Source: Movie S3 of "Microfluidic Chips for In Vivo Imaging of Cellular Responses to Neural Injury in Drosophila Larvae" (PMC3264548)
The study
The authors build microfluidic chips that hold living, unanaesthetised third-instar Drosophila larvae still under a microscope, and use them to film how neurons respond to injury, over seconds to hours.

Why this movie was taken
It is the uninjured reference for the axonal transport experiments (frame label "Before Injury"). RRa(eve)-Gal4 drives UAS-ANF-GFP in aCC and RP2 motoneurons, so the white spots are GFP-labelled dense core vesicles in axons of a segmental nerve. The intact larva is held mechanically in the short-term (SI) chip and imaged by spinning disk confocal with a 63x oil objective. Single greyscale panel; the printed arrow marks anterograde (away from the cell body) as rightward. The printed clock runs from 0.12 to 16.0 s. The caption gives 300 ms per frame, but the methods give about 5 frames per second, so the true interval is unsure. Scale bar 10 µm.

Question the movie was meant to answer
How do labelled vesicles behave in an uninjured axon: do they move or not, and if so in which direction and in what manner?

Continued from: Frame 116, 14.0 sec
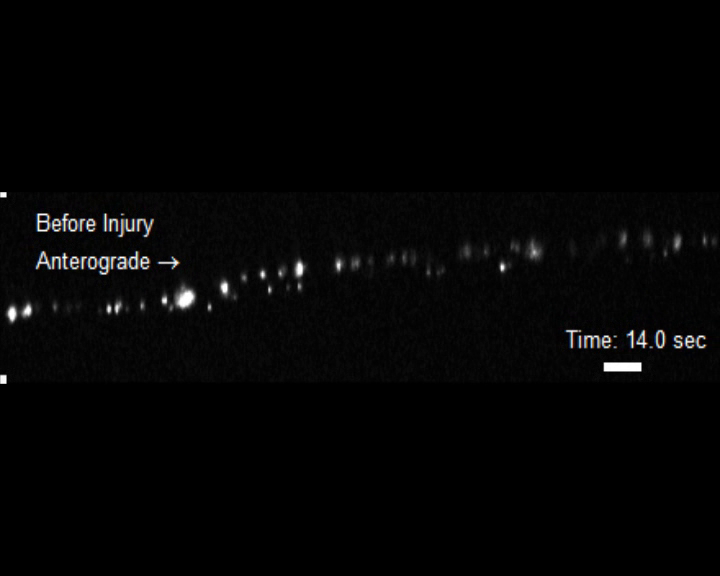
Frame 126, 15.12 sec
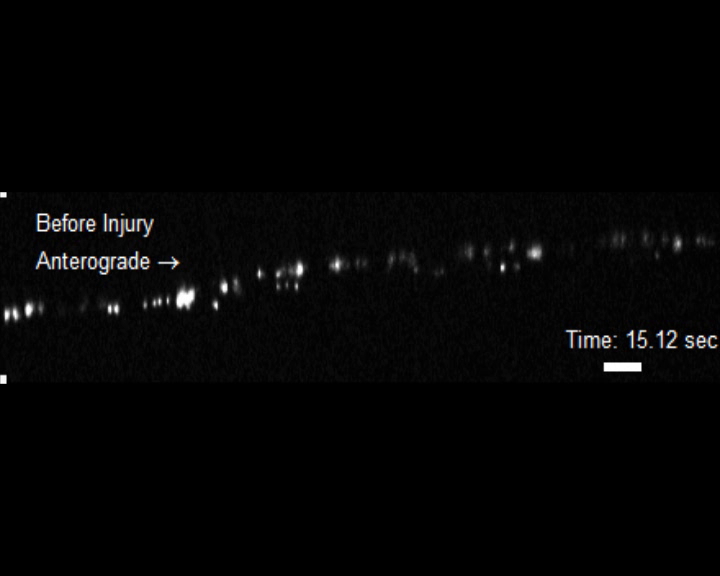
The motoneurons keep releasing single vesicles from bright spots in both directions. In the distal half of the nerve, a bright off-row punctum dims as a vesicle travels about 3.5 µm anterograde, mostly late in the interval, and its partner stays put. Farther out, the bright distal vesicle I had called fixed appears to shed a dim companion about 3 µm toward the cell body, so it too probably held more than one vesicle. The innermost spot of that row also splits, with part moving back about 2 µm.

The largest cluster briefly resolves into parts and re-forms, while vesicles on its proximal edge spread retrograde by 1.5–2.5 µm into a short file. These small exits support a leaky pool, whose members probably re-engage dynein at different times, over a blocked track.

Among three off-row vesicles mid-nerve, the innermost advances about 2 µm as the outermost slips back less than 1 µm, which uniform drift cannot explain. The most proximal spot again separates into two.

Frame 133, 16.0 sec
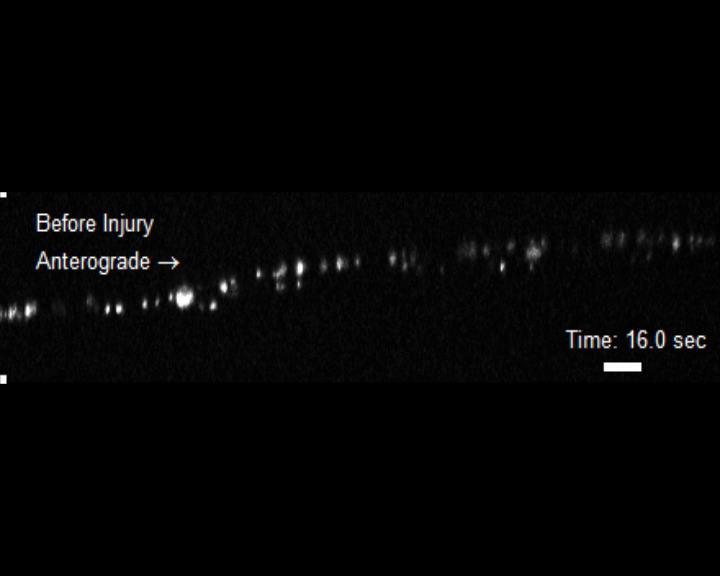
The motoneurons end the sequence still sending vesicles both ways out of apparently parked spots. Mid-nerve, one bright punctum splits: one vesicle runs back about 3 µm while its partner edges out by about 1 µm. Farther out, the dim off-row vesicle that had left its punctum travels about 4 µm more anterograde and reaches the bright distal spot, which spreads and dims as part of it moves outward. Distally, two vesicles retreat about 2 µm; the bright one between them slips under 1 µm and a faint neighbour holds still, so slight drift cannot explain all of it.

A very dim vesicle now appears on the largest cluster's distal side, probably leaving anterograde, so the cluster may leak both ways while its core persists.

Across the 16 s on the printed clock, the uninjured axons show two-way, stop-and-go transport: a few outward runs exceed 20 µm, at least one vesicle reverses, and a large paused pool partly exchanges. This probably reflects intermittent kinesin and dynein engagement, though the movie shows neither motor.

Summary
ACC and RP2 motoneurons package ANF-GFP neuropeptide cargo into dense core vesicles and ship it along axonal microtubules toward the muscle terminals. In other work, kinesin-3 Unc-104 gets vesicles out of the cell body and speeds outward runs, while kinesin-1 and dynein keep them moving both ways (PMC12772503). At clock 0.12 s, vesicles lie as separate, unevenly spaced puncta. By 1.0–2.12 s some run several micrometres outward or back past stationary neighbours. Opposing vesicles cross from 3.0 s, when one vesicle also reverses. A faint distal vesicle threads past the parked distal row by 4.48 s, over 20 µm from its start. Near the cell body, two vesicles close on each other (4.48–6.24 s), then meet and probably pass by 7.48 s. From 9.0 s to the end, apparently parked spots repeatedly release vesicles in either direction, often toward the cell body. The largest cluster stays in place throughout while vesicles seem to join and leave its edges. Slight shared slips suggest small larval movements, but these cannot explain opposing runs.

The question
Many vesicles move, in both directions, while others remain stationary over the intervals seen. Movement is saltatory: directed runs from about 2 µm to over 20 µm, pauses, reversals and departures from bright stationary spots. The longest runs are anterograde: one leaves the proximal cluster and covers about 24 µm by 6.24 s, and two distal ones cover over 20 µm each. Retrograde runs are mostly slower and shorter, but reach 10–14 µm, and outnumber outward ones among the traces that can be followed; fast, dim outward vesicles are the easiest to lose, so this is not a flux. Roughly half of the followed traces shift less than 2 µm. A mid-nerve off-row vesicle turns outward at 2.12–3.0 s and back again by 5.36 s while standing clear of others, so reversal is established for it. In the same study's distal-stump movie vesicles stay in place, so the traffic here is not made by the imaging. The movie answers clearly that transport is bidirectional and intermittent, and only partly on flux and speed, because axons overlap and the frame interval is disputed.

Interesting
First, the largest cluster and a bright distal spot keep their places at 0.12, 3.48, 7.48, 12.0 and 16.0 s while nearby cargo changes. The cluster's summed signal stays within about 15% of its start, though its centre is saturated. They could be local holding sites, or overlapping vesicles in several axons. Persistence is certain, exchange likely. Photobleaching or photoactivating one cluster in a single labelled axon, with a microtubule marker, would test this.

Second, parked vesicles are not stuck. A distal vesicle that had stood still for several seconds backed away by 7.48 s and passed its neighbour, and one off-row spot gave up vesicles on both sides (12.0 s), one probably only passing through. Pausing may be a reversible motor state, giving axons a mobilisable reserve. I am confident of release, less of mechanism. Measuring dwell times after partial Unc-104, kinesin-1 or dynein loss would test it.

Third, the long outward runs average about 4–6 µm/s at 5 frames per second, or 3–4 µm/s at 300 ms, fast for dense core vesicles. They can be followed image by image, so mistaken matching is not the cause. Steady outward runs in the study's proximal-stump movie come out nearer 1.5 µm/s at 5 frames per second, and this field is about twice as wide as in either stump movie, so a wrong scale bar or time base is possible, as is truly faster uninjured transport. My confidence in the absolute speed is low. Timestamped imaging with a calibrated scale would settle it.

